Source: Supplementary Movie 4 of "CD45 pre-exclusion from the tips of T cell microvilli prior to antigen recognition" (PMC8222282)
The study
The authors use super-resolution microscopy to map surface proteins on microvilli (thin membrane projections) of human and mouse lymphocytes, and live imaging to study early contacts between T cells and antigen-presenting cells.

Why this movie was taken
It is the no-antigen condition of the live calcium experiment. Mouse OTII-Rag2-/- CD4+ T cells, whose receptor is specific for ovalbumin, were loaded with the calcium indicator Fluo-4 AM (green, brighter when calcium rises) and mixed with mouse B cells not pulsed with ovalbumin peptide. Panel A: label-free 3D optical diffraction tomography overlaid with Fluo-4. B: Fluo-4 alone, single plane, grey scale 0-250. C (the lower map, marked ROI): automatically found T cell areas, numbered 1 and 4. D: mean Fluo-4 intensity of each area against time, cell1 cyan, cell4 yellow. 28 frames, about 11 s apart, for about 5 min, at 37 °C. Field of view about 37 µm across.

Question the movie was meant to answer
How do T cell calcium signal and cell contacts behave over time when the B cells carry no added antigen?

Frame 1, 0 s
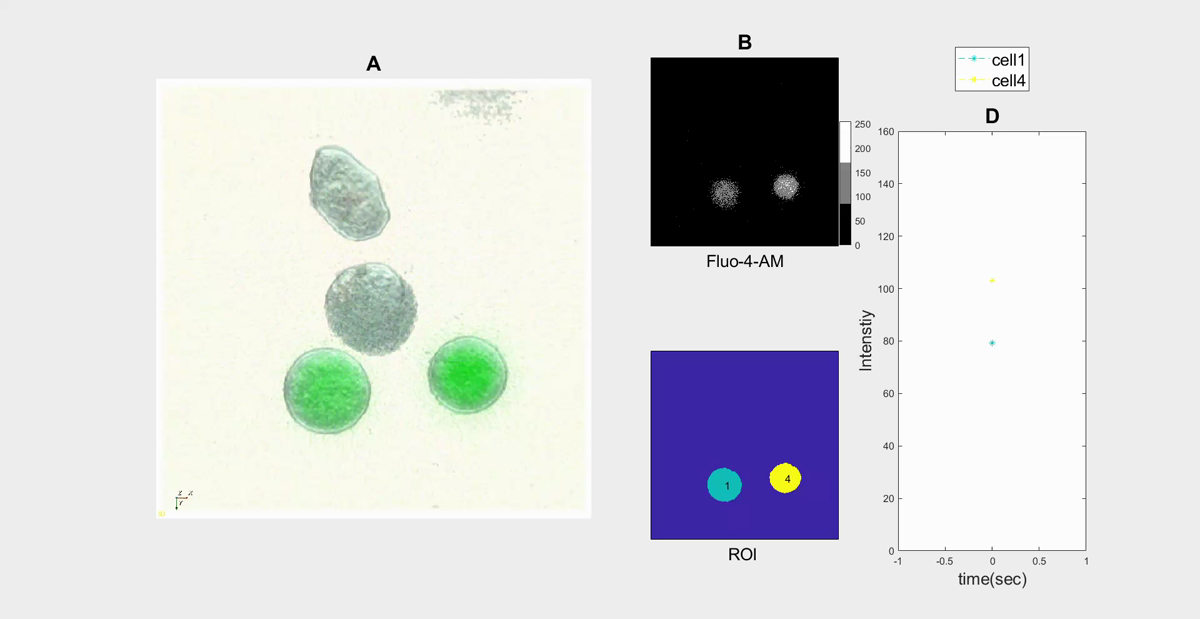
Two OTII CD4+ T cells, identified by their Fluo-4 load, sit near two unlabelled cells, presumably the B cells. An OTII T cell probes a partner's surface with receptor-bearing microvilli, looking for ovalbumin peptide on MHC class II. In T cells generally, a match triggers Lck and ZAP-70, then PLCγ1, whose product IP3 empties the ER calcium store. STIM1 then opens Orai1 channels, and cytosolic calcium climbs within seconds to a minute or so. These B cells were given no ovalbumin peptide, so the receptor should meet only self peptides, and the experiment asks whether touch and adhesion alone can raise calcium.

At the start both T cells are round and smooth-edged, without a leading edge or a flattened synapse, as expected of resting or newly settled cells. Cell 1 is the round B cell's close neighbour, but a clear strip of roughly 0.6 µm separates the two cell bodies. T cell protrusions are typically 300–400 nm long and can reach 4 µm (PMC9178122), so microvilli could bridge it unseen. Cell 4 stands free, about 2.7 µm from the same B cell; the second B cell is elongated and angular, perhaps because it is polarised or crawling. Mean Fluo-4 is about 79 in cell 1 and 103 in cell 4, so the T cell without a close partner is the brighter. Fluo-4 is not ratiometric, so that gap may reflect dye loading, cell thickness or focal height rather than calcium; each cell's change from its own start will be more telling.

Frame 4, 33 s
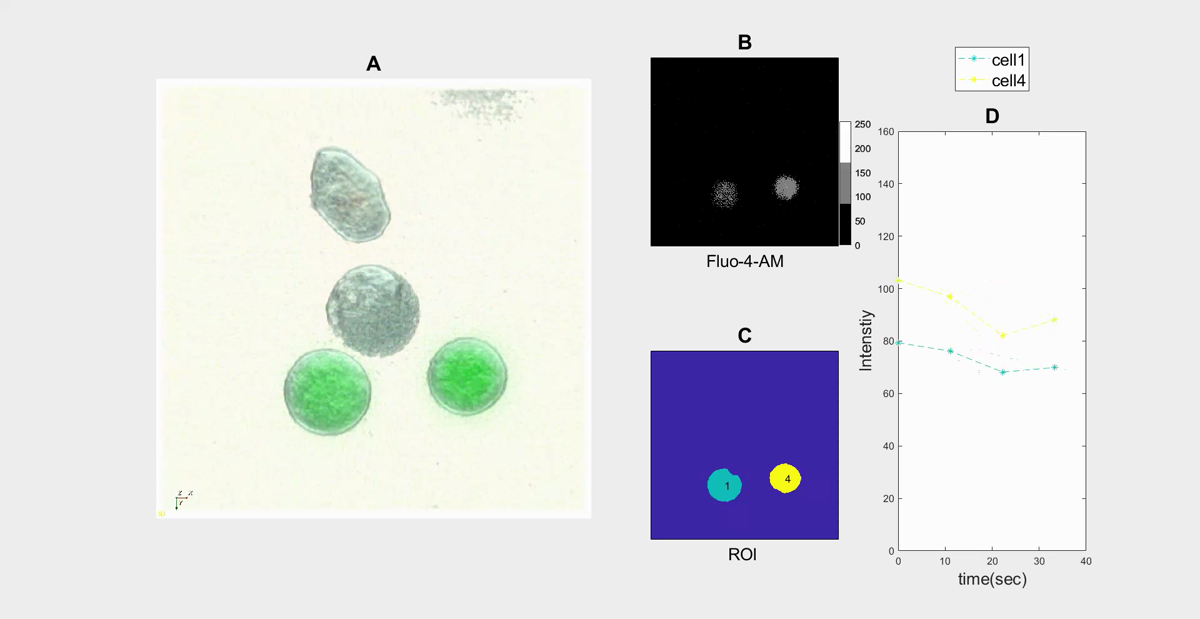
Neither T cell mounts a calcium response in the first half-minute. Mean Fluo-4 falls in cell 1 from about 79 to 68 by 22 s and in cell 4 from 103 to 82, then recovers slightly to about 70 and 88. In T cells generally, triggered receptors would drive a clear rise through store release and Orai1 entry, whereas cell 1 dims beside the round B cell, with their bodies still a fraction of a micrometre apart. So proximity, and microvillar touch if it bridges that gap, has not been enough so far.

The free cell 4 dips and recovers in step with cell 1, so contact is unlikely to be the cause. Bleaching may contribute to the fall, but the shared upturn points to a focus or illumination change as well; a small real drop in resting calcium cannot be excluded.

Both T cells stay round and in place, with no visible spreading or flattening onto a partner. The round B cell's surface texture changes, perhaps through membrane remodelling or slight rotation.

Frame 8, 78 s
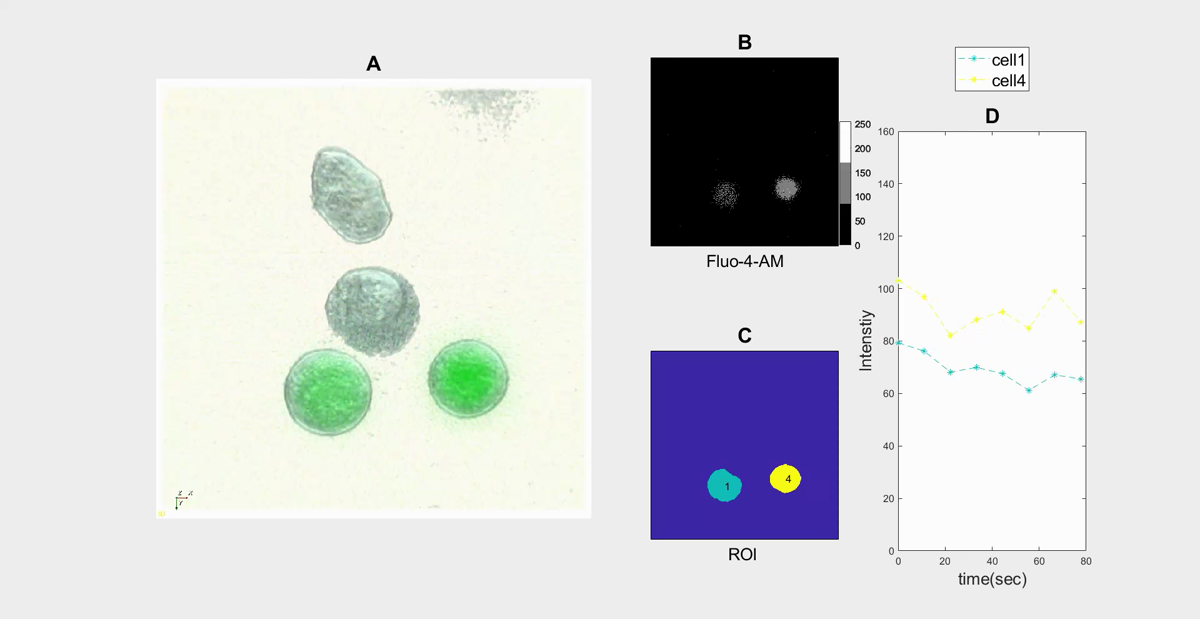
Neither T cell has raised its calcium signal above its start past one minute, by which time a T cell that meets agonist has usually responded. In this study's own peptide-pulsed recording, one T cell more than doubled its Fluo-4 by 22 s and reached about five times its start by 67 s. Here cell 1 drifts from about 70 to 65 and cell 4 ends near 87, leaving them about 17% and 15% below their starting values. With no ovalbumin peptide added, any receptor binding to self peptide is probably too brief to get through proofreading and build the ZAP-70–LAT complex that activates PLCγ1. Pumps such as SERCA and PMCA would then hold cytosolic calcium down, although an uncalibrated dye cannot show that these cells began at rest.

Cell 4 reaches about 99 at 67 s, but falls back within one frame. Cell 1 rises with it, after a shared dip at 56 s, so a focus or illumination change explains this better than a calcium spike. A small flicker in cell 4 is possible: T cells can open Orai1 spontaneously without antigen, though rarely in open space (PMC5747518).

Neither T cell spreads, crawls or flattens. The round B cell keeps reshaping its surface, with a smooth dome beside a grainy side facing the T cells; ruffling, rotation or an uneven reconstruction could each produce this.

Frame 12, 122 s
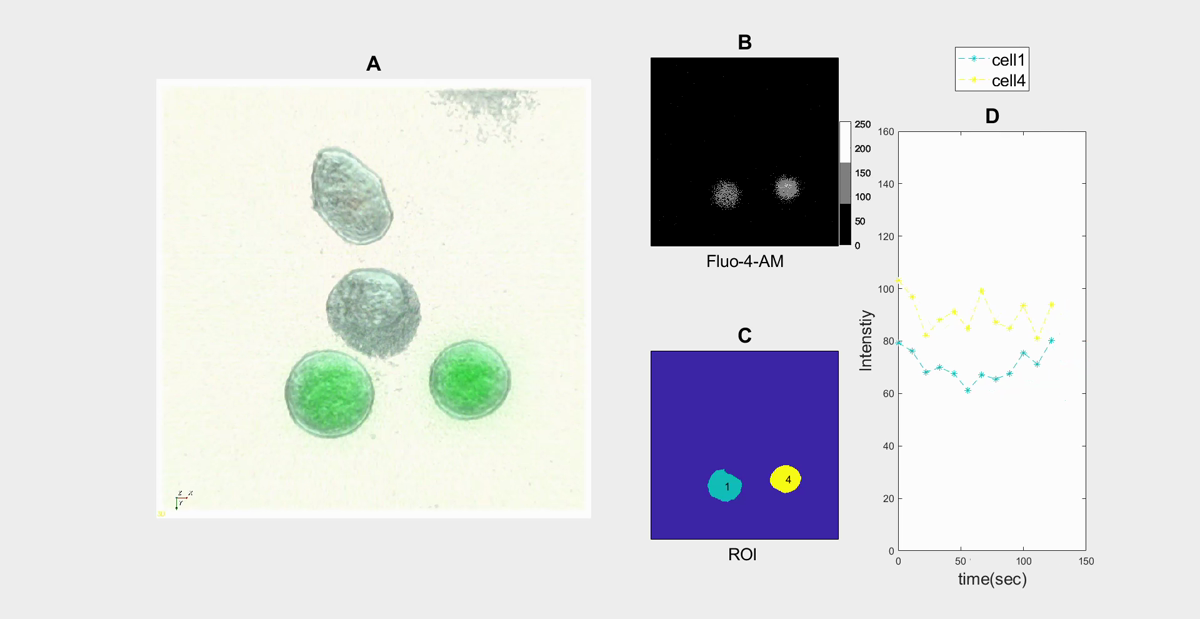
Cell 1's Fluo-4 signal recovers to its starting level, but neither T cell makes an agonist-like calcium rise by two minutes. Cell 1 climbs unevenly from about 65 to 80, while cell 4 moves between about 81 and 94 with no clear trend. Both rise at 100 s, dip at 111 s and rise again at 122 s, so these steps probably share a focus or illumination cause. Cell 1's slower upward drift is not matched by cell 4. It could be a small calcium gain, perhaps from weak self-peptide or adhesion signalling beside the B cell, or a slight change in cell height within the single imaged plane. Store release followed by strong Orai1 entry would normally lift the signal well above baseline.

This recovery weakens bleaching as the main reason for cell 1's earlier fall.

Both T cells stay round, with no visible spreading or flattened synapse, so any microvillar contact has not led to obvious cytoskeletal commitment. The round B cell changes most: its smooth dome, small at the start, now covers much of the cell behind a sharp rim. The T cells in the same images barely change, so the B cell is probably turning or remodelling.

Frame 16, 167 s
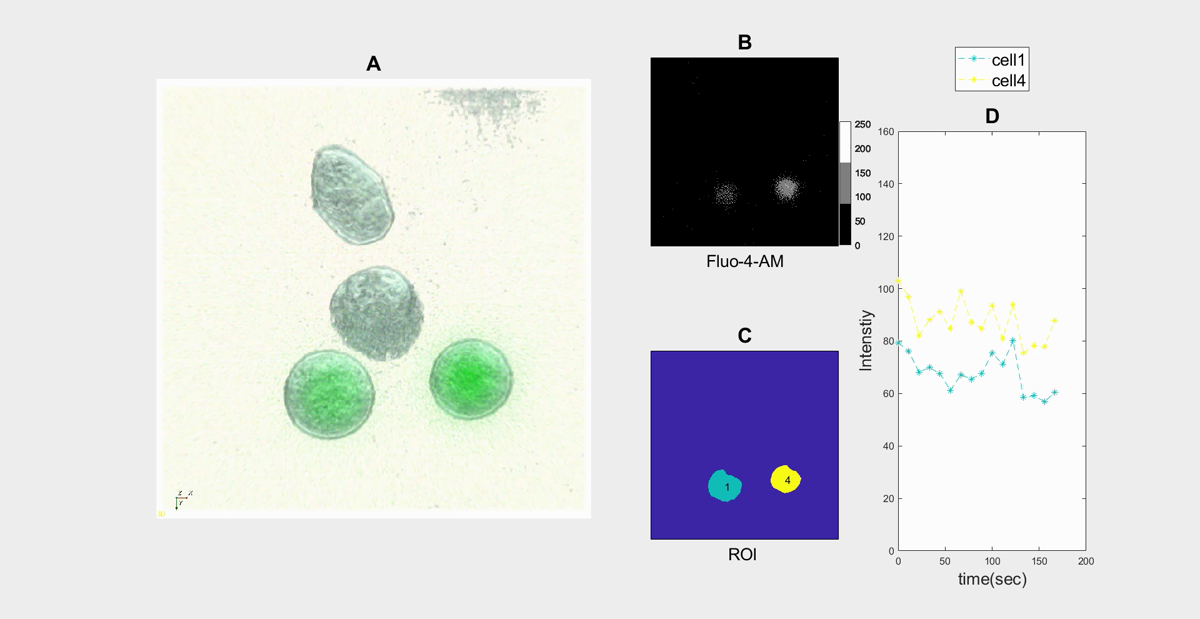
Neither T cell shows a calcium rise. Cell 1 loses the gain it had built by two minutes and, at nearly three minutes, sits about 24% below its starting Fluo-4 level. Its mean falls from about 80 to 58 in one 11 s step, then holds at 57 to 60. Pumps such as PMCA and SERCA could clear calcium that quickly, but cell 4, with no close partner, drops from about 94 to 75 in the same step, so a shared focus or illumination change is more likely.

Cell 1's earlier climb therefore now looks less like contact signalling; a small, brief calcium gain remains possible, but no sustained Orai1 entry followed it. Cell 4's return to about 88 is within its usual scatter.

Cell 1 stays round and close to the round B cell, with no visible flattening or spreading. That B cell's smooth dome is still large and sharp-rimmed at 133 and 144 s, then draws back to the side away from the T cells while the grainy region facing them spreads. The change is ordered over several frames, which suits a turning cell or slow membrane remodelling, and no T cell response accompanies it.

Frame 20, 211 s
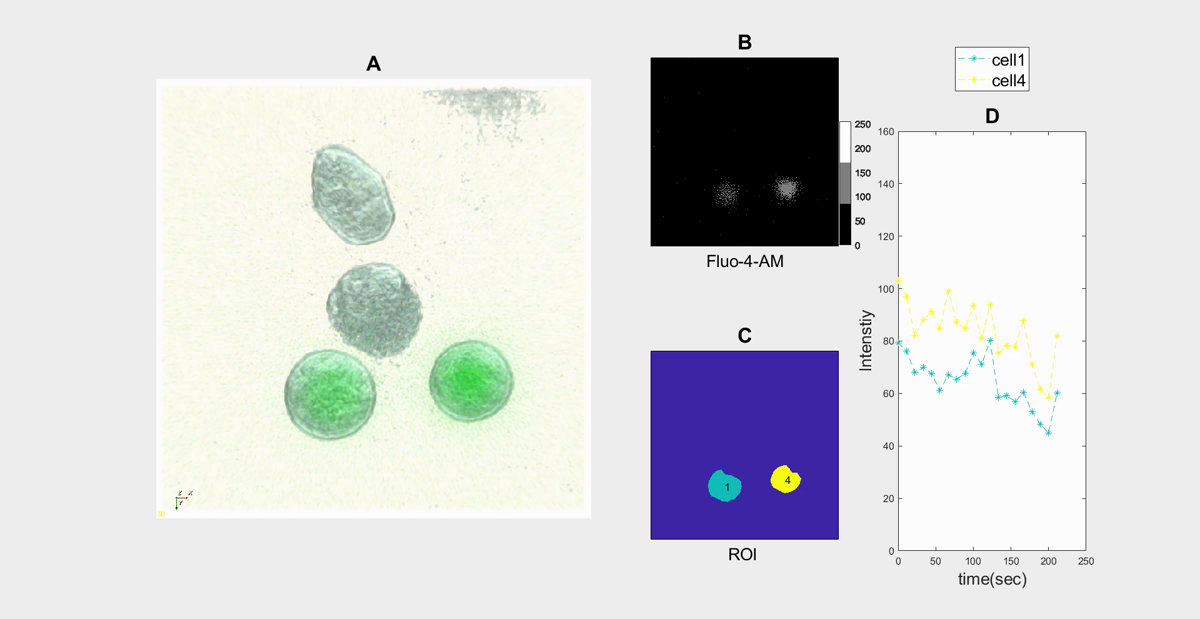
Neither T cell shows a triggered calcium rise by three and a half minutes, and the sudden brightening at the end is not a calcium response. Fluo-4 fades over three frames, from about 60 to 45 in cell 1 and from 88 to 58 in cell 4, then jumps back in one step to about 60 and 82. Cell 1 keeps roughly three-quarters of cell 4's brightness throughout, close to the ratio at the start, although only cell 1 is close beside the B cell. Independent T cells rarely time store release or pumping together this closely, so focus drift followed by correction, or changing illumination, is the likely cause. In one of this study's peptide-pulsed recordings, two well-separated T cells likewise flicker in step while only one holds a strong calcium rise. The rebound also rules out bleaching as the main reason for this fall, and a triggered cell should rise above its own baseline, which neither does.

Cell 1 keeps its round outline, without a visible flattened synapse. The round B cell's edge and surface texture still change, so it may be ruffling or turning, but cell 1 gives no separate calcium response to it.

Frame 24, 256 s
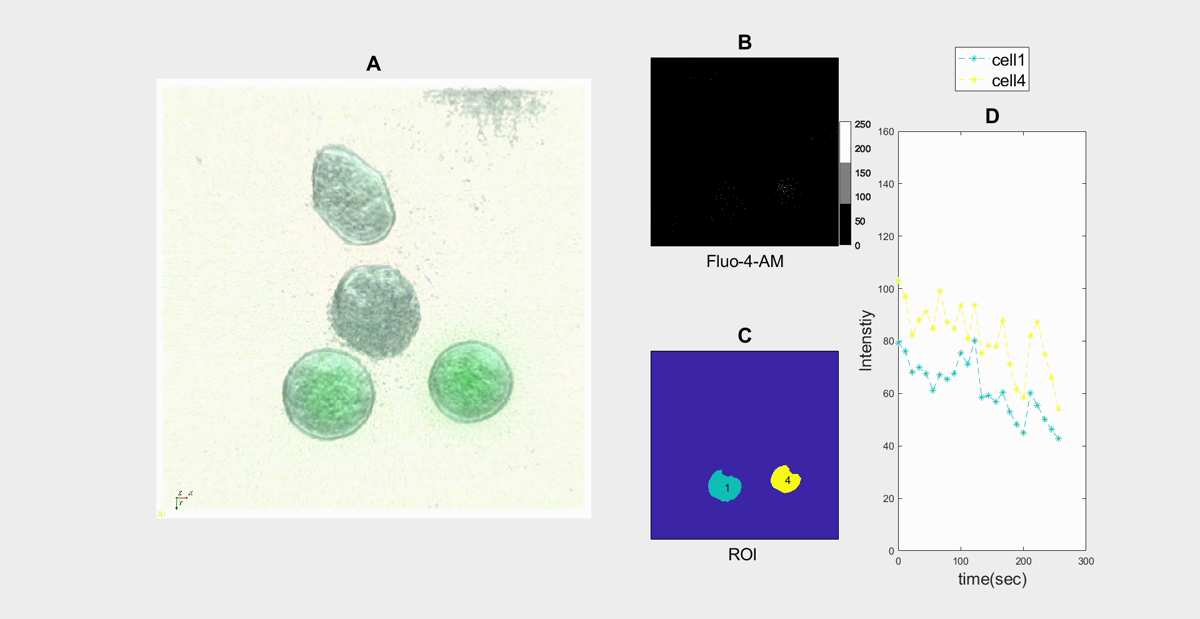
Neither T cell signals as the fifth minute begins: both fade to their lowest Fluo-4 levels yet, about 43 in cell 1 and 54 in cell 4. They part briefly at 222 s, when cell 4 edges up to about 87 while cell 1 slips to 55, but this is within the usual scatter, and both then decline. Each ends close to half its starting value, with or without a B cell close by, so contact does not explain the loss. Repeated focus or illumination drift fits, perhaps over a slow background of bleaching or of dye export, which is common at 37 °C. In this study's peptide-pulsed condition, a T cell that makes no lasting rise also loses about half its Fluo-4 in five minutes, so such fading does not need the absence of antigen. A matched fall from already raised calcium in both cells is less likely, but Fluo-4 alone cannot exclude it because the starting level is not calibrated.

Cell 1 stays round beside the round B cell, without visible spreading or flattening. The elongated B cell holds its shape and place, which weakens the earlier suggestion that it was crawling.

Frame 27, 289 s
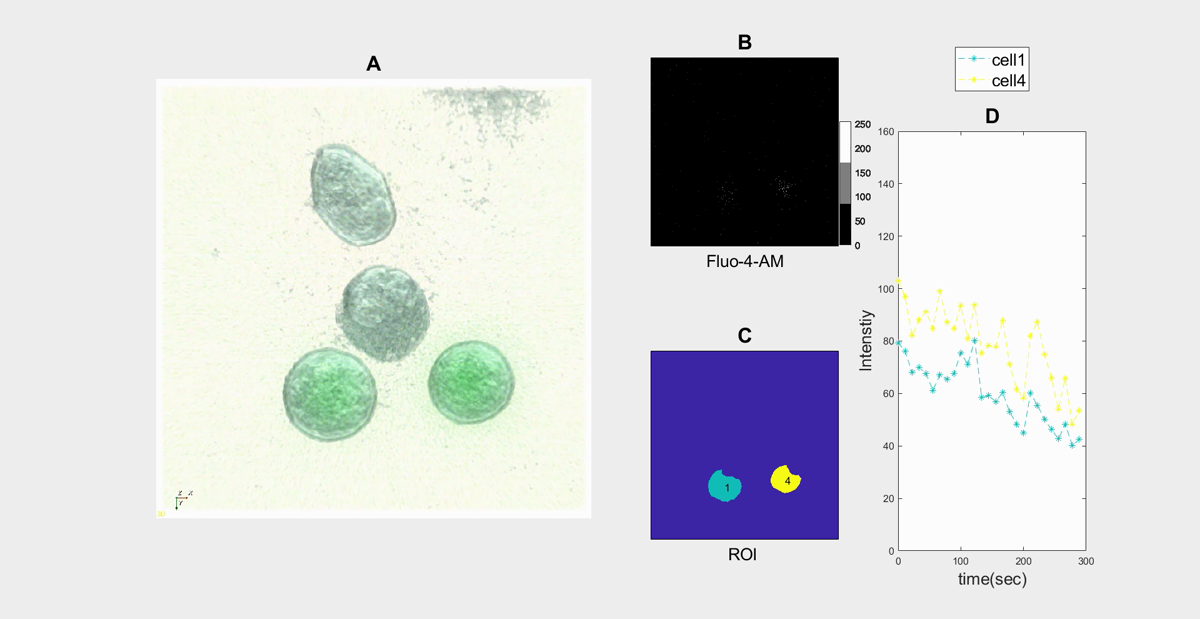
Neither T cell responds by 289 s, after nearly five minutes without added peptide. Fluo-4 flickers up at 267 s, to about 48 in cell 1 and 66 in cell 4, drops to about 40 and 48, then recovers slightly to near 42 and 54, just over half of each starting value. The shared steps again point to focus or illumination, while successively lower rebounds make slow bleaching or dye loss underneath more likely.

The round B cell is the only cell that visibly changes: a cleft appears at its edge, then a smooth dome returns opposite the grainy side facing the T cells, and its centre shifts by somewhat under 1 µm toward cell 4. Ruffling, turning or passive rolling could each do this. Cell 1 stays round beside it, without flattening or a separate calcium rise, and a clear strip still separates the two bodies.

This fits receptors that find no agonist and so never sustain PLCγ1 signalling and Orai1 entry. However, the fading could hide small calcium flickers, and only one T cell was near a partner. The study's peptide-pulsed recordings show that T cells of this kind can respond, with about three- to fivefold Fluo-4 rises, but they do not test these two cells.

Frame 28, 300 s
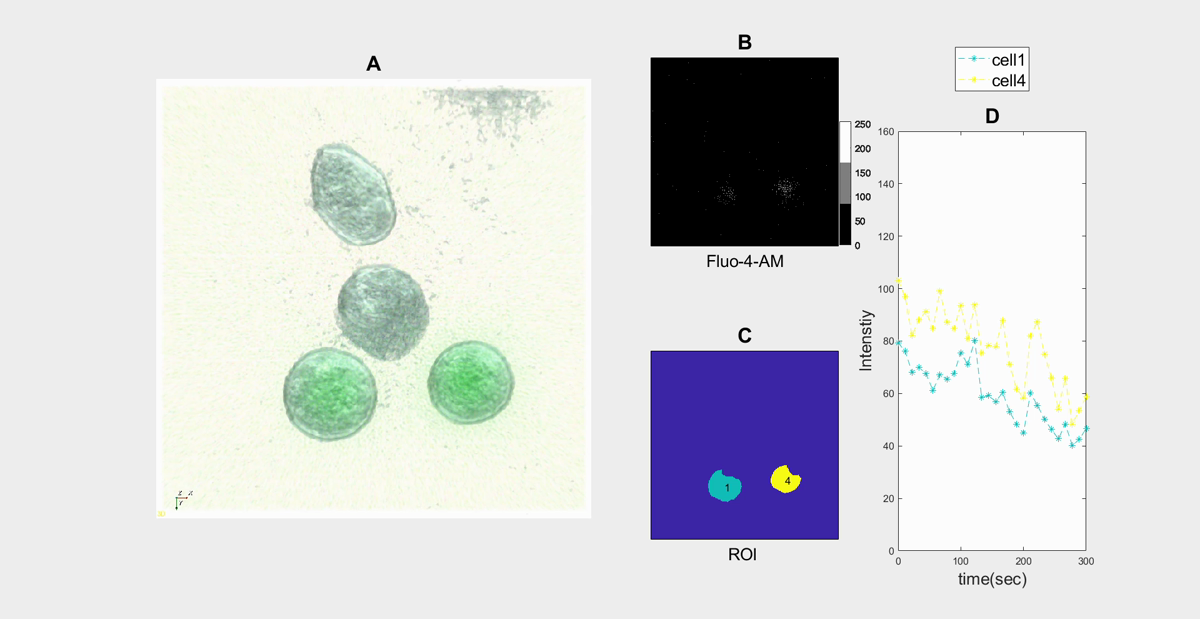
Neither T cell has raised its calcium signal above its start by the end of the five minutes. Fluo-4 edges up in step, from about 42 to 47 in cell 1 and from 54 to 59 in cell 4, leaving each at just under 60% of its start. The near-equal proportional loss, with or without a close neighbour, still points to a shared optical or dye cause. A calcium response through PLCγ1 and Orai1 should have carried a cell above its own baseline.

Cell 1 keeps its round edge beside the round B cell, with no visible flattening. A clear strip of roughly 0.7 µm still separates their bodies, so microvilli could touch across it, but no broad contact or synapse is evident. The B cell's dome blends a little into the grainier side. Across the movie that dome has grown, drawn back and grown again over minutes, while the T cells' surfaces in the same images stayed steady, so turning or slow remodelling explains it better than uneven reconstruction alone.

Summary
OTII T cells probe B cells with receptor-bearing microvilli for ovalbumin peptide on MHC class II. In T cells generally, a match drives ZAP-70 and PLCγ1 signalling, ER calcium release and sustained Orai1 entry, all of which Fluo-4 would report as brightening. Without added peptide, neither T cell shows this. Mean Fluo-4 starts near 79 in cell 1, close beside the round presumed B cell, and near 103 in cell 4, which is free. Both sag, then cell 1 returns to about 80 at 122 s before both drop in the next frame. They fade together to 200 s, rebound at 211 s and fade again, ending at 300 s near 47 and 59. Because both lose about 40% and share most steps, contact is unlikely to be the cause; focus or illumination changes over slow bleaching or dye loss fit better. Both T cells stay round and near their starting places, without a visible leading edge or flattened synapse. A clear strip of about 0.5–1 µm separates cell 1's body from the B cell throughout; microvilli, usually 300–400 nm but up to 4 µm long (PMC9178122), might bridge it unseen. The round B cell's smooth dome grows by 56–144 s, draws back by 167–222 s and grows again, probably through turning or slow remodelling.

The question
The movie answers partly. Without added antigen, neither T cell makes a sustained calcium rise above its starting level in five minutes; the complete trace at 300 s shows this best. Cell 1's 122 s peak only regains its starting value, and the 211 s rebound is shared with cell 4. In the study's peptide-pulsed recordings, by contrast, one T cell rises about fivefold within 67 s with its outline merged with a B cell's, and another rises about threefold, while a third fades by half much as these do. Cell 1 remains beside the round B cell and cell 4 remains about 2–3 µm from it, so no new contact forms and no synapse is evident. The limits are one close pair whose bodies never visibly touch, no direct view of microvilli, and an uncalibrated starting level, so a slow fall from raised calcium cannot be excluded. The 11 s sampling would miss most spontaneous local calcium signals, which last about 2 s in lymph node T cells without specific antigen (PMC5747518). The measured areas also shrink by about a fifth and lose a notch, although brightness over the whole cells falls by a similar third or more.

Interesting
Both T cells' outlines widen steadily by roughly 7–8% between 0 and 300 s, and the elongated B cell widens about as much; the round B cell widens less. The change is therefore not specific to T cells. Slow osmotic swelling or settling of all the cells could do it, and might dilute or thin the Fluo-4 signal. Confidence is low, because focus or reconstruction drift could also widen every edge. Volume and dry mass from calibrated tomograms, with membrane dye and beads as a fixed size reference, would test it.

Fluo-4 is brightest over each T cell's centre. The large lymphocyte nucleus may hold much of the dye, although cell thickness and blur could do the same, so confidence is low to moderate. A nuclear stain and confocal sections would separate these, and would show whether area means hide calcium changes near the membrane.

At 222 s cell 4 brightens slightly while cell 1 dims, against their usual shared pattern. It could be a small spontaneous calcium flicker in the free cell; confidence is very low, because two other steps also differ in direction. Faster ratiometric imaging, with and without an Orai1 blocker, would test it.

